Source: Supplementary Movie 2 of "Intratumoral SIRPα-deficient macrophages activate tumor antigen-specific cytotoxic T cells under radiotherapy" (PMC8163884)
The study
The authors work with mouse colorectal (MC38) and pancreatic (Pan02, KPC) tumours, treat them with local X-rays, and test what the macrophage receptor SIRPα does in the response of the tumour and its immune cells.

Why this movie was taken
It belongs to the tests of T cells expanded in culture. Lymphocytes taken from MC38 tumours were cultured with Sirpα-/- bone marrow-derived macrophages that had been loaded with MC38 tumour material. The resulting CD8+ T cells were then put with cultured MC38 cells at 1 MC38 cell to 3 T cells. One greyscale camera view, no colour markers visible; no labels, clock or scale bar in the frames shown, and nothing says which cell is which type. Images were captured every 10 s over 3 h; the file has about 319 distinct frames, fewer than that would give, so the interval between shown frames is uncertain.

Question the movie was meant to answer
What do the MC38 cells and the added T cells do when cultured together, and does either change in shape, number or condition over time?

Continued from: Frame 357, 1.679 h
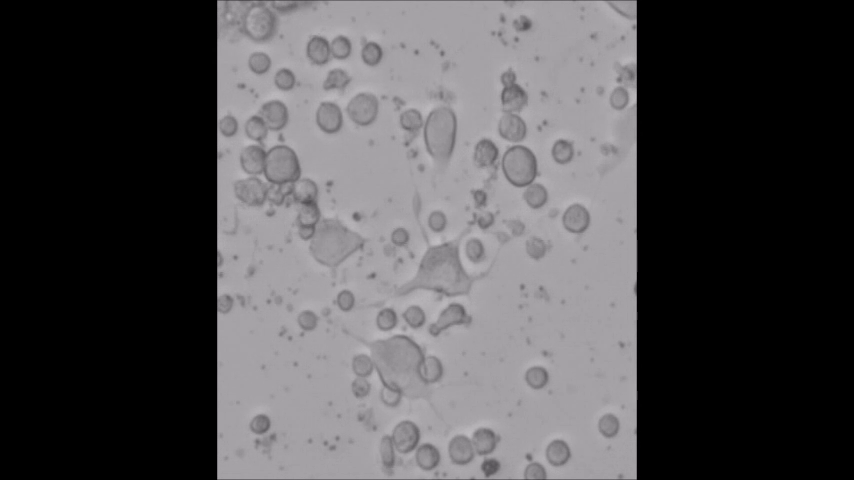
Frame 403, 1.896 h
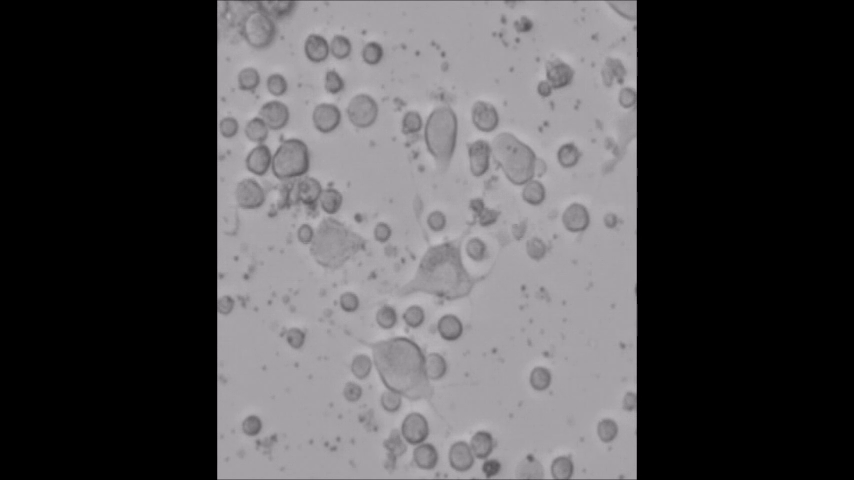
The rounded large cell, possibly a tumour cell, now looks as if it is losing membrane integrity, the clearest lysis-like event so far. It stays smooth and dark-edged until 1.858 h; at 1.868 h a clear balloon appears at one pole and a thin bleb on the opposite flank, and by 1.896 h the whole cell is pale and elongated. Losing the dark edge suggests its contents now resemble the medium optically, as expected when a leaky cell swells and its cortex fails. The cell pressing beside the balloon's origin is the one that left the spindle's flank and has touched this cell on and off since about 1.25 h. It presses again from about 1.81 h and separates as the balloon forms, so perforin delivery is plausible. The long-staying round neighbour is another candidate, and the earlier recovery urges caution.

The flat cell beside the branched remnant also turns granular and loses its crisp border by 1.896 h, possibly early injury. Death may not be confined to targets: among the lower small cells, one fades to a pale ghost and an elongated one crumples into granular material.

The branched remnant stays dark-edged but becomes angular, so it has not visibly lysed. The contracted cells stay anchored, and the spindle cell keeps its shortened, smooth form.

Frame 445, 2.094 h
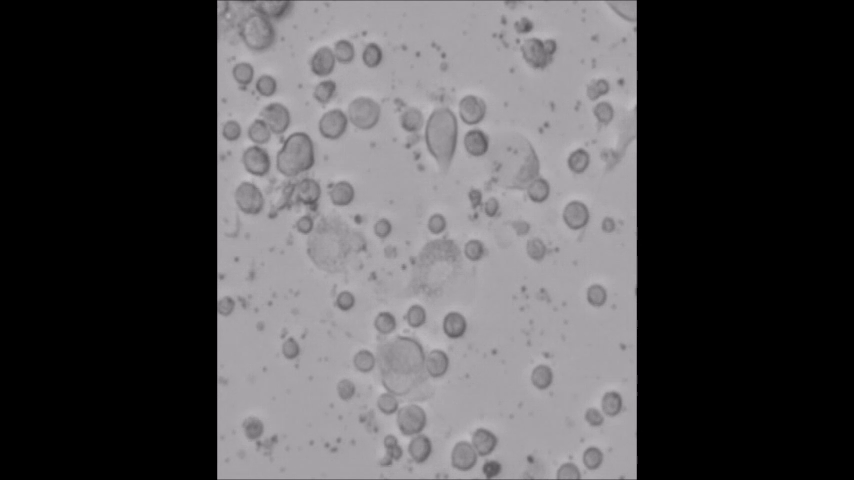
Four large cells, probably MC38, are now losing membrane integrity, so the contractions I left unproven now look like preludes to lysis. The rounded large cell swells and pales by 1.962 h into a ghost with a crescent of denser material, making its early recovery temporary. The branched neighbour below the spindle loses its processes by about 1.962 h, leaving granular cytoplasm around a pale nucleus, and the flat cell fades similarly. The polygonal cell follows last, its outline dissolving around a rounded nucleus between 2.061 and 2.094 h.

Leaking cytoplasm with the nucleus left in place fits lytic death. Perforin pores could cause it, with ion and water entry outpacing membrane repair; death is not resolved at the molecular level. Round cells still border most of these ghosts. The granular attacker candidate, now between the rounded ghost and the spindle, breaks into lobes from about 1.98 h but re-forms as one smooth, dark-edged cell by 2.057 h, so it did not die or visibly divide. Near-synchrony could also reflect shared culture stress, yet the spindle cell, the dark-edged branched remnant and most small cells stay intact, favouring selective killing.

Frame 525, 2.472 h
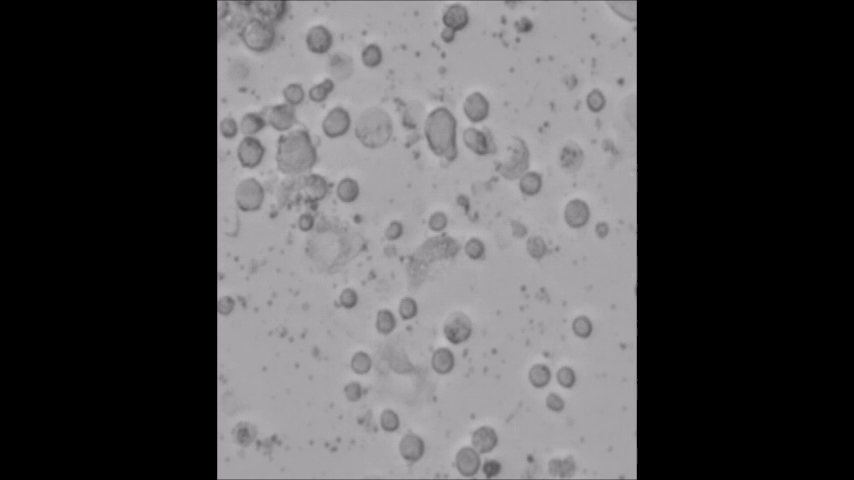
Death is spreading to cells that had held out, including many small ones, so my claim of selective killing now looks too strong. The branched remnant stays smooth and dark-edged until 2.410 h, then by 2.472 h turns pale, granular and lumpy. Its smooth phase was therefore a pause before failure, not recovery. A spread cell at the edge of the view, already drawn in, balloons by 2.340 h and is a ghost by 2.472 h. A large round cell across from the spindle had paled by 2.222 h and swelled around scattered granules, as expected when membrane integrity fails.

The spindle cell, probably MC38, responds last. Between 2.344 and 2.410 h its point gives way to a clear bleb, consistent with lost anchorage and cortex detaching from membrane. Its flank neighbour is the cell that pressed on the rounded cell as that one ballooned; it has carried a granular bulge and reshaped since about 2.12 h, so this candidate killer may itself be injured.

At least five small cells fade or become granular, several away from any target. If they are T cells, activation-induced death or killing of one another is possible, but shared culture or light stress is too. The earlier ghosts shrink into residual granular material.

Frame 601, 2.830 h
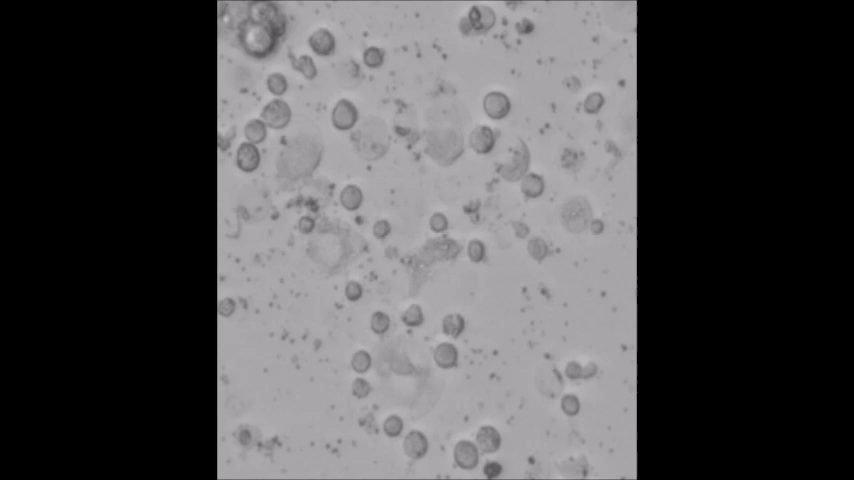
The spindle cell, probably MC38 and the last large adherent cell to hold out, now loses membrane integrity. By 2.585 h its body has separated into a dark-edged sphere above a granular bag, with its reshaping neighbour pressed to the flank; its edge fades from about 2.660 h, and by 2.712 h it is pale, ending as a denser remnant under a faint balloon. This fits perforin-type pore damage followed by water entry and leakage. The neighbour then separates, still dark-edged but granular. This one cell touched the spindle at about 0.9-1.0 h, pressed on the rounded cell as it ballooned, then returned here, making it the best candidate for a serial killer. In other systems, T cells do kill several targets in turn, and repeated sublethal hits add up (PMC8410835); here contact alone does not show delivery.

The branched remnant briefly bulges, then smooths and fades to a ghost, so its failure is gradual. Death also reaches round cells: its flank cell dissolves into granules by about 2.651 h, weakening any reading of it as a surviving killer. The large round cell to its left fades, as do others across the field. Some may be detached tumour cells, others T cells; spread through shared stress remains possible. Many small cells stay sharp-edged, so death is widespread but not universal.

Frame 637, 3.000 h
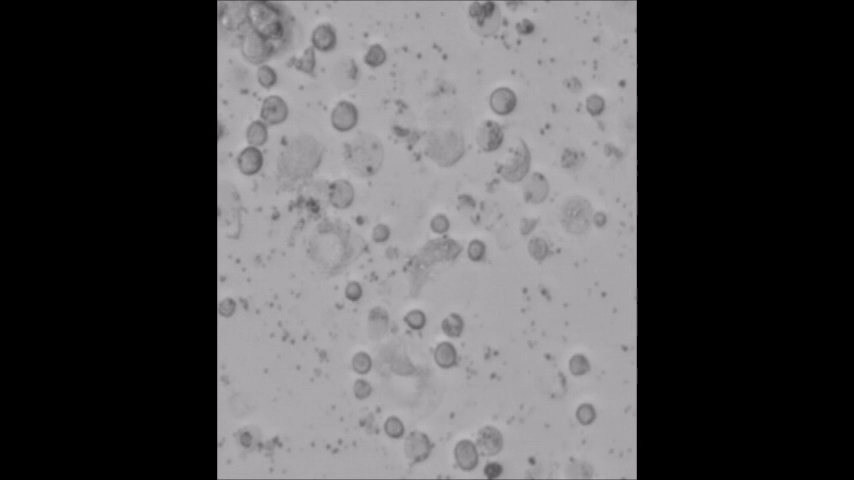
Death has moved on to the round cells, because every large adherent cell in view, probably MC38, is already a ghost and none recovers. A round cell near the debris pile loses its dark edge and swells slightly between about 2.858 and 2.887 h; another beside the crescent-shaped ghost does so more slowly, from about 2.868 to 2.925 h. One beside the lower ghost fades to a pale shell by 2.972 h. This fits failing membranes, with water entering and contents leaking out. A small cell beside the debris is dark-edged at 2.906 h and gone at 2.915 h, leaving granular residue, so it probably lysed. The round cell beside the spindle remnant, the candidate serial killer, becomes half clear and half granular, so it did not stay healthy.

Some cells remain active: a two-lobed body rounds into one by 2.915 h, and a tapered cell rounds up, both sharp-edged. Most survivors now crawl little.

Early contacts and delayed lysis fit T-cell killing, but without markers or tumour-only controls, round-cell identity and shared culture or light stress remain unresolved.

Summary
CD8+ T cells are expected to scan tumour cells and, on recognising antigen, deliver perforin and granzymes. Here cells were assigned only by form. At 0 h, large adherent cells, probably MC38, are spread and smooth, while many smaller cells, probably T cells, are tapered and crawling. By 0.406 h about two thirds of the small cells are round, and they move less. Contacts form and break, and a large rounded cell contracts abruptly, then partly re-inflates by about 0.5 h, about a fifth narrower than before.

The attached cells contract before they fail. The spindle cell draws in from both ends from about 0.85 h, thin cells thicken from about 0.9-1.1 h, the branched cell collapses at 1.27-1.39 h, and by 1.679 h two others are dense, anchored bodies. Membrane integrity then appears to fail: the rounded cell balloons at 1.868 h, contracted neighbours become ghosts by 2.094 h, the branched remnant fails by 2.472 h and the spindle cell by 2.712 h. By 3.000 h every large adherent cell in view is a ghost, many round cells have also failed, and debris has accumulated.

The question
Partly answered. The probable MC38 cells change from spread (0 h) to contracted (1.142 and 1.679 h) to pale, ballooned remnants (3.000 h), with no lasting recovery, so their intact number falls. The small cells crawl, touch them and mostly round up; some die and others stay sharp-edged at 3.000 h. I saw no convincing division, and drift into and out of view makes their count unreliable.

The order of contact, contraction and lysis fits T-cell killing. One small cell touches the spindle cell, then the rounded cell as it balloons, then the spindle again until it fails. However, the movie has no markers, tumour-only culture or control T cells, and the paper's other two movies also contain added T cells, so it cannot prove who killed whom, or that Sirpα-/- macrophages made these T cells better killers.

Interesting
1. Contraction precedes lysis, by roughly half an hour or more in several adherent cells. It could reflect sublethal pore damage, with calcium entry activating actomyosin; in other systems, perforin hits admit calcium and add up before a solid-tumour cell dies (PMC8410835). The sequence is clear, the cause a guess. Calcium and membrane-integrity dyes, with perforin-deficient T cells, would test it.

2. Dying cells often swell into one clear balloon, leaving the nucleus or dense material behind. This suggests lytic death, perhaps pyroptosis, since granzyme B can cleave gasdermin E (PMC7794676), or secondary necrosis after apoptosis. I am fairly confident of the lytic form, not the pathway. Gasdermin E cleavage and knockout, caspase-3 reporters and LDH release could separate these.

3. Most small cells lose their polarity by 0.406 h, and many round cells later fail, some away from targets. Early rounding also occurs in the companion MC38 movie, so it may belong to the culture conditions. Shared stress from temperature, pH or light, activation-induced death, or mutual killing, which requires T cells to present the peptide themselves (PMC6881447), could explain the deaths; some may be detached MC38. The change is clear, its cause uncertain. Labelled populations, each imaged alone under identical conditions, plus Fas-ligand blockade, would help.

